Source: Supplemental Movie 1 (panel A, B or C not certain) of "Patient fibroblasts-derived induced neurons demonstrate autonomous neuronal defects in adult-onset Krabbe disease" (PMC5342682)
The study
Krabbe disease is caused by mutations in GALC, a lysosomal enzyme that breaks down psychosine and galactosylceramide. The authors convert skin fibroblasts from two adult-onset patients (KD1, KD2) and healthy controls directly into induced neurons (iNeurons) by knocking down PTBP1, and compare the cells.

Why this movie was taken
It belongs to a live-imaging comparison of control, KD1 and KD2 iNeurons. Cells were transfected with Mito-GFP two days earlier (green, mitochondria) and incubated with Lysotracker-Red (red, lysosomes). Nothing in the file or its labels says whether this part is the control (A), KD1 (B) or KD2 (C), so the genotype is unsure. Single panel, DeltaVision fluorescence microscope; one frame every 3 s for 3 min, 61 frames, with the clock printed at lower left (0.298 s to 3 min 0.136 s). Scale bar 15 µm.

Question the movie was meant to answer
What shape and distribution do mitochondria have in these live iNeurons, how do they move over 3 min, and where are the lysosomes relative to them?

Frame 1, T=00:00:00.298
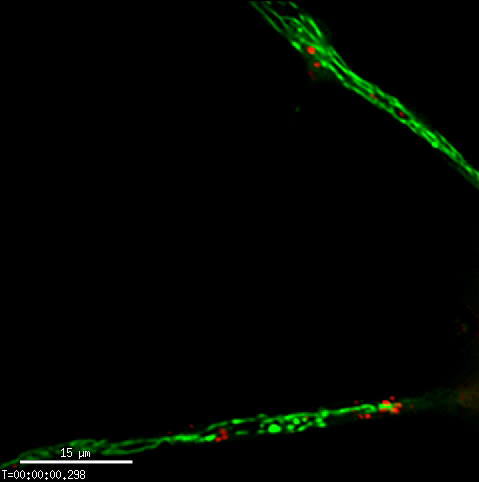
Two stretches of iNeuron process are filmed here, fibroblast-derived cells whose mitochondria carry Mito-GFP and whose acidic compartments, mainly lysosomes and late endosomes, take up Lysotracker. In neurons generally, mitochondria lie along microtubules, are carried by kinesin and dynein, and are reshaped by fusion and fission, while lysosomes use the same tracks and clear damaged organelles. GALC works inside lysosomes; when it fails, psychosine builds up and could disturb both organelles, so the next three minutes test mitochondrial shape, mobility and position relative to lysosomes. The genotype is unknown, so nothing here can yet be called healthy or diseased.

The two processes start in different states. One holds long, thin mitochondria running in parallel, many over 5 µm, which suggests a fused population aligned on bundled microtubules; its few lysosomes sit where the process widens and in narrow gaps between the tubules. The lower process keeps tubules along much of its length but has a local group of round or short mitochondria, one swollen to over 1 µm, probably from local fission or swelling, though tubules seen end-on could contribute. At one end its mitochondria fade as the process flares into a broad, out-of-focus body, probably a cell soma, so the array seems to leave the focal plane there rather than stop. Its largest lysosome cluster lies on that side, partly overlapping mitochondria; a smaller one lies beside the array further out, clear of them. Movement cannot be judged from one frame.

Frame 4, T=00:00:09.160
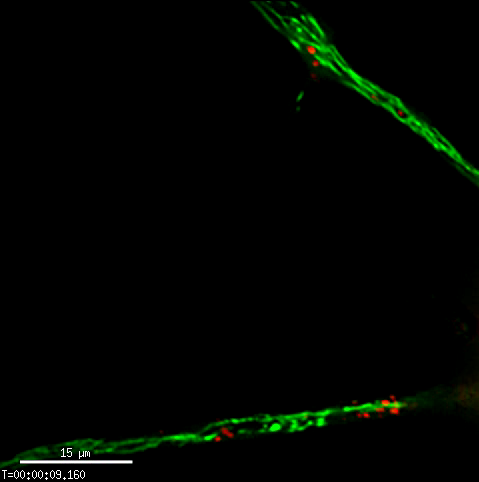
A short mitochondrion leaves the widened part of the straighter process and travels out to one side, which makes that widening a probable branch point. No outline of a side extension is visible, so a thin branch is inferred from the path alone. The mitochondrion first shows faintly beside the lysosomes at about 6 s. By 9 s it lies roughly 2 µm further out, about 1.5 µm long and aligned with its path, close to a smaller mitochondrion that has stayed put. That gives roughly 0.7 µm/s for one step, within the range of motor-driven transport on microtubules in other neurons and too fast and directed for diffusion. Kinesin is a plausible motor if the branch's microtubules point plus-end outward, but their polarity is unknown.

The long tubules in the shaft only flex slightly, and the neighbouring lysosomes barely move, so the mitochondrion is not carried along with them. In the other process, lysosomes reshuffle within their clusters, probably by short local transport. The swollen mitochondrion persists, while its smaller neighbours change outline without a clear fusion or fission.

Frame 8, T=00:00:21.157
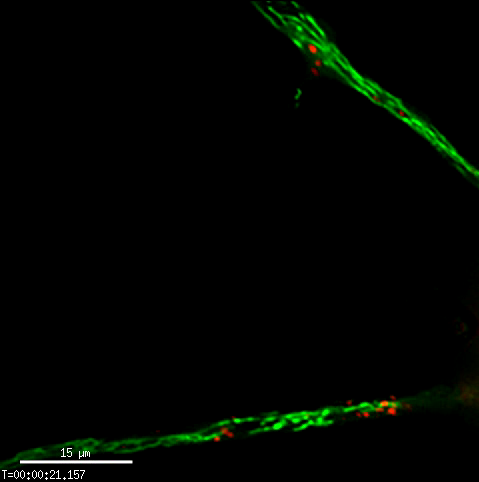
The group of round and short mitochondria in the lower process is remodelling into tubules. By 15 s the swollen mitochondrion is continuous with a thin tail about 3-4 µm long, lying along the process where only a dim fragment was visible at 9 s. By 21 s its body is less round, and the compact, looped neighbours have spread into short, slanted tubules. Motors pulling membrane out along microtubules could do this, as in other cells, and the tail may also have fused with the fragment. A tubule tilting into focus would look similar, so fusion is not proven. The quick recovery of tubular shape weakens the earlier suggestion of lasting fragmentation.

The mitochondrion in the side extension has stalled: it briefly meets or overlaps its small neighbour, makes no net advance and is bent by 21 s, probably tethered or held by opposing motors. Lysosomes stay in their clusters with only small shifts, so the remodelling shows no clear link to lysosome arrival.

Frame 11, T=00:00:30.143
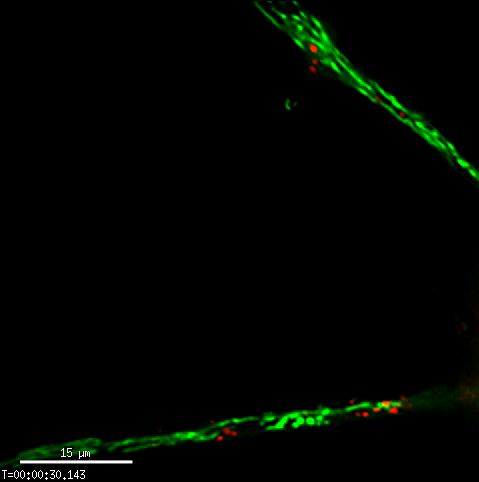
Mitochondria in both processes shorten and thicken together after 21 s, the largest change in Mito-GFP pattern of the movie so far. In the straighter process, parts of the shaft hold beaded, brighter segments with gaps by 27-30 s, where long thin tubules ran at 21 s. In the other, the slanted tubules give way to several round mitochondria about 1 µm wide by 30 s, next to tubules that stay elongated. The first swollen mitochondrion is not one of them; it remains drawn out and slanted, so rounding has moved to its neighbours.

The shared timing points to one cause rather than separate local fissions. A small focus change is possible, although the shaft lysosomes keep their place and brightness. Otherwise a brief shared disturbance, such as calcium entry or mechanical strain, could bead the tubules; elsewhere calcium can drive rapid, reversible pearling without division (PMC13627768). Nothing here reports calcium or tension, and division is not proven.

The isolated mitochondrion resumes outward travel, covering about 2 µm between 21 and 27 s and passing beside its small neighbour without stable fusion, then pauses and curls. The run is probably motor transport interrupted by tethering; the curling fits the general shortening.

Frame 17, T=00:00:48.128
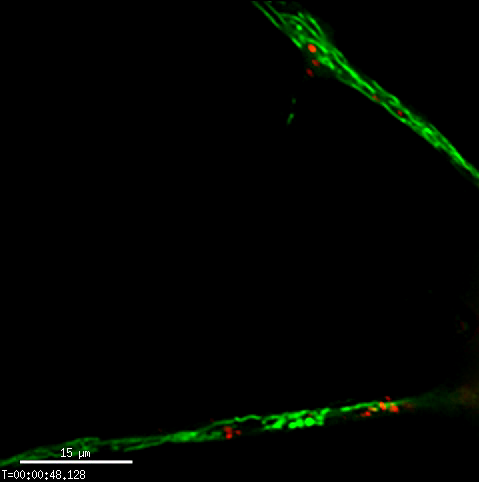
The straighter process's mitochondria regain a continuous, parallel array: the beaded segments and gaps at the far end of the shaft begin to close by 33 s, and thin tubules run through there at 48 s. Recovery this fast argues against lasting fission, as raised at 30 s; transient constriction or tubules shifting in and out of focus fits better.

The isolated mitochondrion stays curled until 36 s, when only one curved body is seen. By 39 s it has straightened along its path and advanced nearly 2 µm, leaving a small mitochondrion behind, then hardly moves to 48 s. This second stop-and-go run probably reflects motors overcoming a temporary tether. The pair may simply have overlapped at 36 s, so neither fusion nor fission is shown.

In the other process, round mitochondria persist in a short row beside slanted tubules while the straighter shaft recovers, so here the rounding outlasts the shared disturbance. Lysosomes regroup over roughly 1 µm but stay in the same clusters. One dim lysosome stays at the edge of the largest round mitochondrion, as it has lain there while the row formed, but no others gather.

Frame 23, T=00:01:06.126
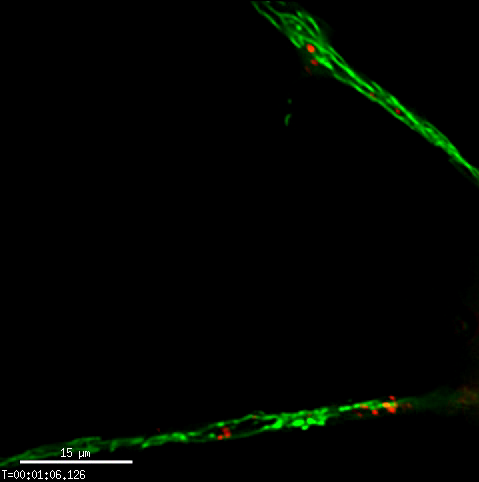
The lower process's mitochondria redistribute along its two edges. From about 57 s, a thin tubule runs along the lower edge from the group of round mitochondria toward the nearer lysosome cluster, leaving a gap between it and the upper tubule by 66 s. Motor-driven extension along microtubules is plausible, though a dim tubule coming into focus would look similar. The upper tubule meanwhile looks more beaded, without proven division. The row of round mitochondria becomes more irregular after 54 s: one end blends into a branched tubule while an oval body about 1.4 by 0.9 µm remains, so the rounding is only partly reversible here.

Lysosomes still shuffle within their two clusters. Toward the presumed soma, about half to two thirds of their signal overlaps mitochondria, the most so far, but this shows closeness at the resolution limit, not proven contact or mitophagy. At the widening of the straighter process, the outermost of three lysosomes fades by 66 s, probably by leaving focus.

The isolated mitochondrion makes a brief excursion: at 60 s it jumps about 1 µm, dims to about half and turns, then is back near its old place and brightness by 66 s. It probably dips out of the focal plane. Its small neighbour drifts only about 0.6 µm sideways, so the pair does not move as one. The straighter process keeps its long parallel tubules, supporting the view that its earlier gaps were transient.

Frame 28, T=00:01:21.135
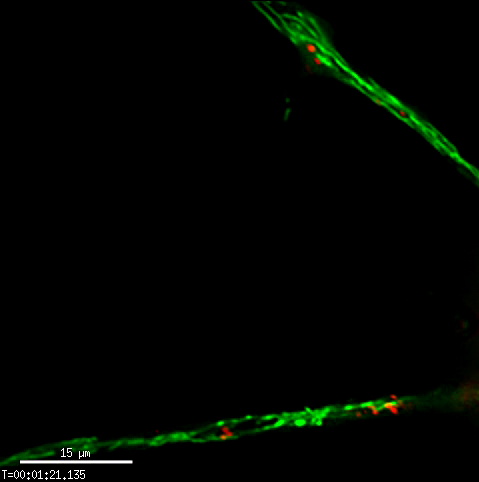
The round mitochondria in the lower process keep losing their row-like arrangement. At 66 s several sat side by side, but by 81 s one oval body about 1.5 by 0.9 µm stands out, while its neighbours form an irregular, branched patch, one arm of which ends in a small round tip. This supports partial reversibility of the rounding, although overlapping tubules could hide individual mitochondria, so refusion is not shown. The two edge tubules stay apart throughout, so they probably follow separate microtubule tracks. The upper one keeps bead-like thickenings without visibly breaking up, so beading here need not lead quickly to fission. Lysosomes stay in their two clusters, one inside the gap between the tubules, and none gathers at the oval body.

In the straighter process, the two shaft lysosomes both shift about 1 µm away from the widening, while the large lysosome there hardly moves. Such slow shared displacement could be hesitant transport or local movement of the shaft contents. The isolated mitochondrion straightens and slips back roughly 0.8 µm toward its small neighbour, still without a sustained run.

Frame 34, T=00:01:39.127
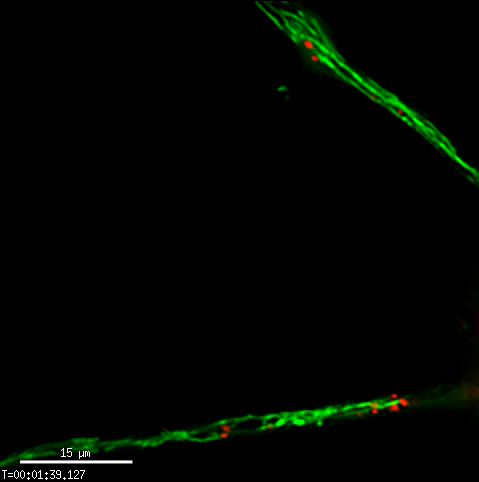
A small round mitochondrion about 0.7 µm wide separates from the lower process's branched patch. It is the rounded end of a tubule at 81-84 s, joined by a thin neck at 87 s, and stands apart from about 90 s to 99 s, making this the clearest candidate for fission so far, although a neck could have left focus. A dim lysosome lies about 0.5 µm from the tip while it thins. In HeLa cells lysosomes mark over half of divisions (PMC8429648); here a single close pass proves no role. The rest of the patch aligns into longer tubules, and the oval body persists.

A lysosome leaves the cluster between the two edge tubules and travels along the lower edge toward the round mitochondria and the presumed soma. It separates by 84 s, covers about 5 µm by 99 s and moves fastest, at roughly 0.7 µm/s, between 90 and 93 s. Such a directed run implies motor transport on microtubules, so lysosomes are not confined to clusters. The lower tubule fades along part of this route, possibly by retraction or defocus. In the cluster nearer the presumed soma, one lysosome advances slightly beyond the mitochondria.

The isolated mitochondrion closes on its small neighbour by 87 s and lies curled nearer the widening by 90 s, having run back about 3 µm since 81 s. Its neighbour stays visible as a dim spot, so this reversal is fairly secure and suggests a switch in motor activity. The straighter process's lysosomes shift together by about 0.5 µm toward the widening, favouring movement of the process over independent transport.

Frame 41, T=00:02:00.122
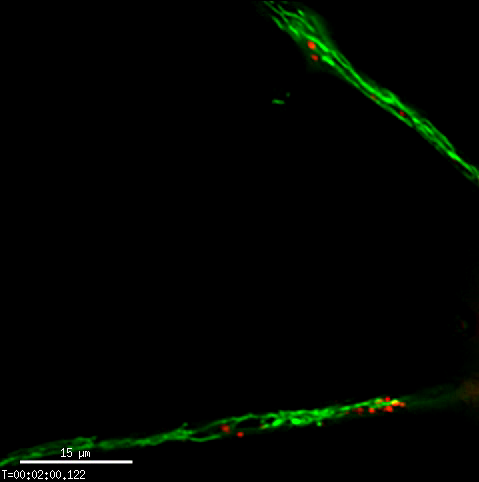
A lysosome in the gap between the lower process's edge tubules now makes a short run in the direction of the earlier traveller: about 1 µm between 99 and 102 s, slower creep to about 2.5 µm by 114 s, then a slip back of roughly 0.5 µm. Such a run probably reflects intermittent motor pulling; its partner stays put. The earlier traveller stalls as a dim spot at the edge of the round mitochondria. In the cluster near the presumed soma, lysosomes draw back by about 1 µm, reversing the slight advance, and overlap mitochondrial tips more strongly.

The oval mitochondrion and its slanted neighbour persist, so rounding there is longer-lived than its partial reversal suggested. The small detached mitochondrion also stays apart, which favours true separation over a neck briefly lost from view. A dim lysosome remains within about 0.5 µm of it. Lasting tethers between the two organelles occur in healthy human neurons too, for about 88 s on average (PMC7985376), so this closeness is no sign of mitophagy.

The isolated mitochondrion moves outward past its neighbour by nearly 2 µm, mostly by 108 s. It swings almost crosswise on the way, so it is probably only loosely held, weakening the earlier view of steady alignment with a track. The straighter process barely changes.

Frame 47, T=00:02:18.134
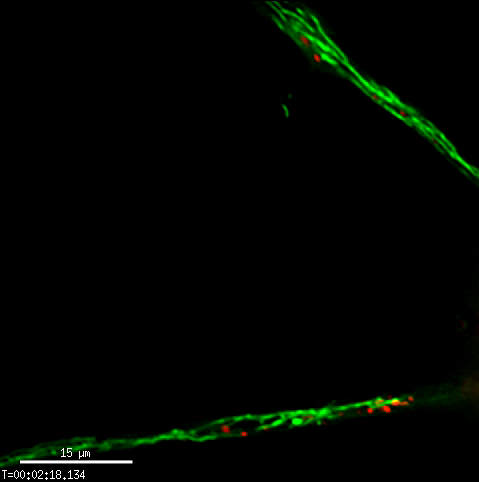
A lysosome leaves the cluster near the presumed soma and travels outward into the mitochondrial group, opposite to the earlier traveller. It covers about 2 µm in the first 3 s, then advances in slower, uneven steps, about 7 µm in all by 138 s; a dimmer one trails it. The earlier traveller meanwhile leaves the edge of the group: between 126 and 129 s it appears to jump about 2.5 µm in between the slanted and oval mitochondria, then retreats by a similar distance by 138 s. Lysosomes therefore enter the group from both sides, probably by kinesin and dynein, and the retreat shows that a visit need not become capture. The second traveller overlaps tubules, not clearly the oval body, so targeted clearance is not shown. The small detached mitochondrion dims gradually beside its lysosome, which could be sinking out of focus. The mobile lysosome between the edge tubules slips back about 1 µm, then jumps forward about 1.5 µm between 132 and 135 s, repeating its stop-and-go motion.

In the straighter process, the large lysosome creeps roughly 1 µm away from its steady partner and loses about half its brightness while the shaft stays sharp, suggesting independent movement, partly in depth. The isolated mitochondrion bends, turns by about 60° and shifts about 1.4 µm, mostly sideways by 132 s. A single narrow extension with one track is therefore doubtful; it may lie in a broader thin region or a moving one.

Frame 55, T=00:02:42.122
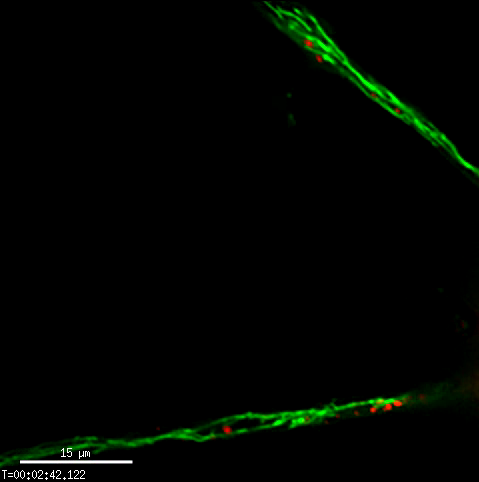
The mobile lysosome between the lower process's edge tubules reverses. After reaching its furthest point at 141 s, it lies beside its steady partner at 144 s, about 2.8 µm back, and a dim lysosome, probably the same one, sits about 2 µm beyond the partner at 147 s and stays there. The retreat runs at 0.7-0.9 µm/s, away from the presumed soma, so one lysosome probably uses motors of both directions within a minute.

The lysosome that entered the mitochondrial group stops at the edge of the oval mitochondrion, and between 156 and 162 s another lysosome crosses the oval body's outline toward it. The body shows a short tail and is longer and slanted at 162 s, within the range of lengths it has already shown, so it has not clearly rejoined the tubules. The crossing shows overlap in projection only. The small detached mitochondrion fades beyond recognition by 159 s while its lysosome remains, by defocus, refusion or loss; no uptake is visible. The faded lower-edge tubule fills in again, restoring two mitochondrial paths around the gap.

The isolated mitochondrion dims abruptly by 147 s and shifts about 1 µm outward while its neighbour barely changes, most likely by leaving focus rather than by breakdown. At the widening, the dimmed large lysosome returns and regains its brightness by 162 s, so its excursion was temporary. The straighter process keeps its parallel tubules; its shaft lysosomes drift slightly toward the widening.

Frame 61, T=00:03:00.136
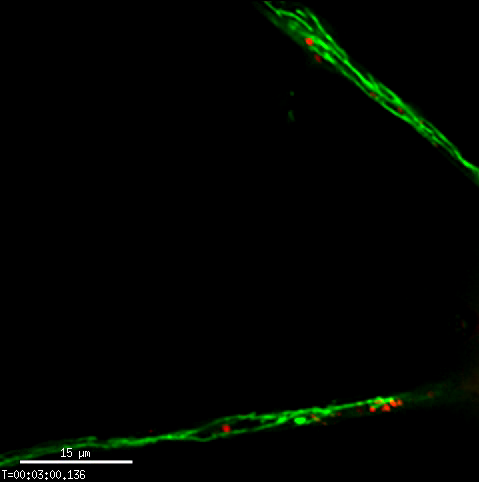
The oval mitochondrion in the lower process's group becomes compact again by 168 s and persists to the end, beside tubules that remain elongated. Its longer, tailed outline at 162-165 s was therefore a brief change, and rounding here is stable over two minutes in one mitochondrion; local swelling is possible, as is a tubule tilting end-on. From 168 s three lysosomes line its side nearer the presumed soma, all within about 3 µm. The one at its edge stays until about 174 s, then slips back roughly 0.7 µm toward its original cluster, so closeness again gives no evidence of engulfment.

The dim lysosome at the lower edge, about 2 µm beyond the steady partner, brightens by 171 s and is lost by 174 s, probably by defocus. In the straighter process, a dim lysosome moves about 1.6 µm along the shaft toward the widening between 171 and 177 s, while the tubules barely change.

Both processes end with mainly long tubules, most of them stable, and clustered lysosomes that occasionally run. Without the genotype, neither the lasting local rounding nor the stop-and-go transport can be attributed to GALC loss.

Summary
Two iNeuron processes keep most mitochondria as long tubules, probably aligned on microtubules, while motors intermittently move individual organelles. Mitochondria in both processes bead or round up together at 21-30 s, so one shared cause is likely, either a small focus change or a brief disturbance. The straighter process recovers its parallel tubules by 48 s, making lasting fission unlikely. The lower process begins with a local group of round and short mitochondria. The first swollen one is drawn out by 15-21 s; a new row of round ones stands at 30 s and breaks up after 54 s, leaving one oval body that lasts to the end. A small round fragment separates from a tubule by 90 s, the best candidate for fission, and fades by 159 s beside a lysosome.

Lysosomes stay mostly clustered, the largest group near a broad, defocused body that is probably a soma. One runs about 5 µm toward it between 84 and 99 s, another about 7 µm away from it by 138 s, and one reverses over about 5 µm at 141-147 s, consistent with bidirectional motor transport. An isolated mitochondrion near the straighter process runs outward, pauses, reverses by 90 s and later swings crosswise. Focus shifts could mimic some shape changes.

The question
The movie answers partly. Mitochondria are mainly long tubules, spread along both processes, with short or round forms concentrated in one stretch (0, 30, 81 and 180 s). Most flex or reshape in place; only the isolated one makes clear excursions (6-9, 21-27, 36-39, 60 and 84-132 s). Lysosomes are few and clustered: at the widening, between tubules and near the presumed soma, where overlap with mitochondria peaks at about 54-66 s. Between the tubules they lie almost clear of mitochondria. Some enter the round group from both sides after 126 s, and one crosses the oval body at 156-162 s. Overlap shows proximity, not contact or mitophagy. Dense bundles and a single apparent plane prevent reliable counts of fission, fusion or moving fractions. With genotype unknown and no labelled control, no effect of GALC can be judged.

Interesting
1. Mitochondria bead and round up in both processes at once, but rounding lasts only in one stretch. A shared calcium or mechanical disturbance with a local weakness could explain this; calcium-driven pearling is reversible in other cells (PMC13627768). I am sure of the timing, but unsure that it is not partly focus, although shaft lysosomes kept their brightness. Fast z-stacks with calcium and membrane-potential sensors would separate these.

2. Lysosomes run both ways and reverse, yet clusters persist beside steady partners, and one stays by the separated fragment until it fades. Local tethers or mixed microtubule polarity could hold them. I am confident of the two longer runs, fairly confident of the reversal, and unsure what became of the fragment. EB3 comets would map polarity, and an acid-sensitive mitophagy reporter would test uptake.

3. The isolated mitochondrion reverses and turns where no surrounding process is visible. It may occupy a thin, moving extension or a broader sheet with loose or crossing tracks. The rotation is clear and the reversal fairly sure, because its dim neighbour stays in place. Membrane and microtubule labels, with photoactivated Mito-GFP, would decide.

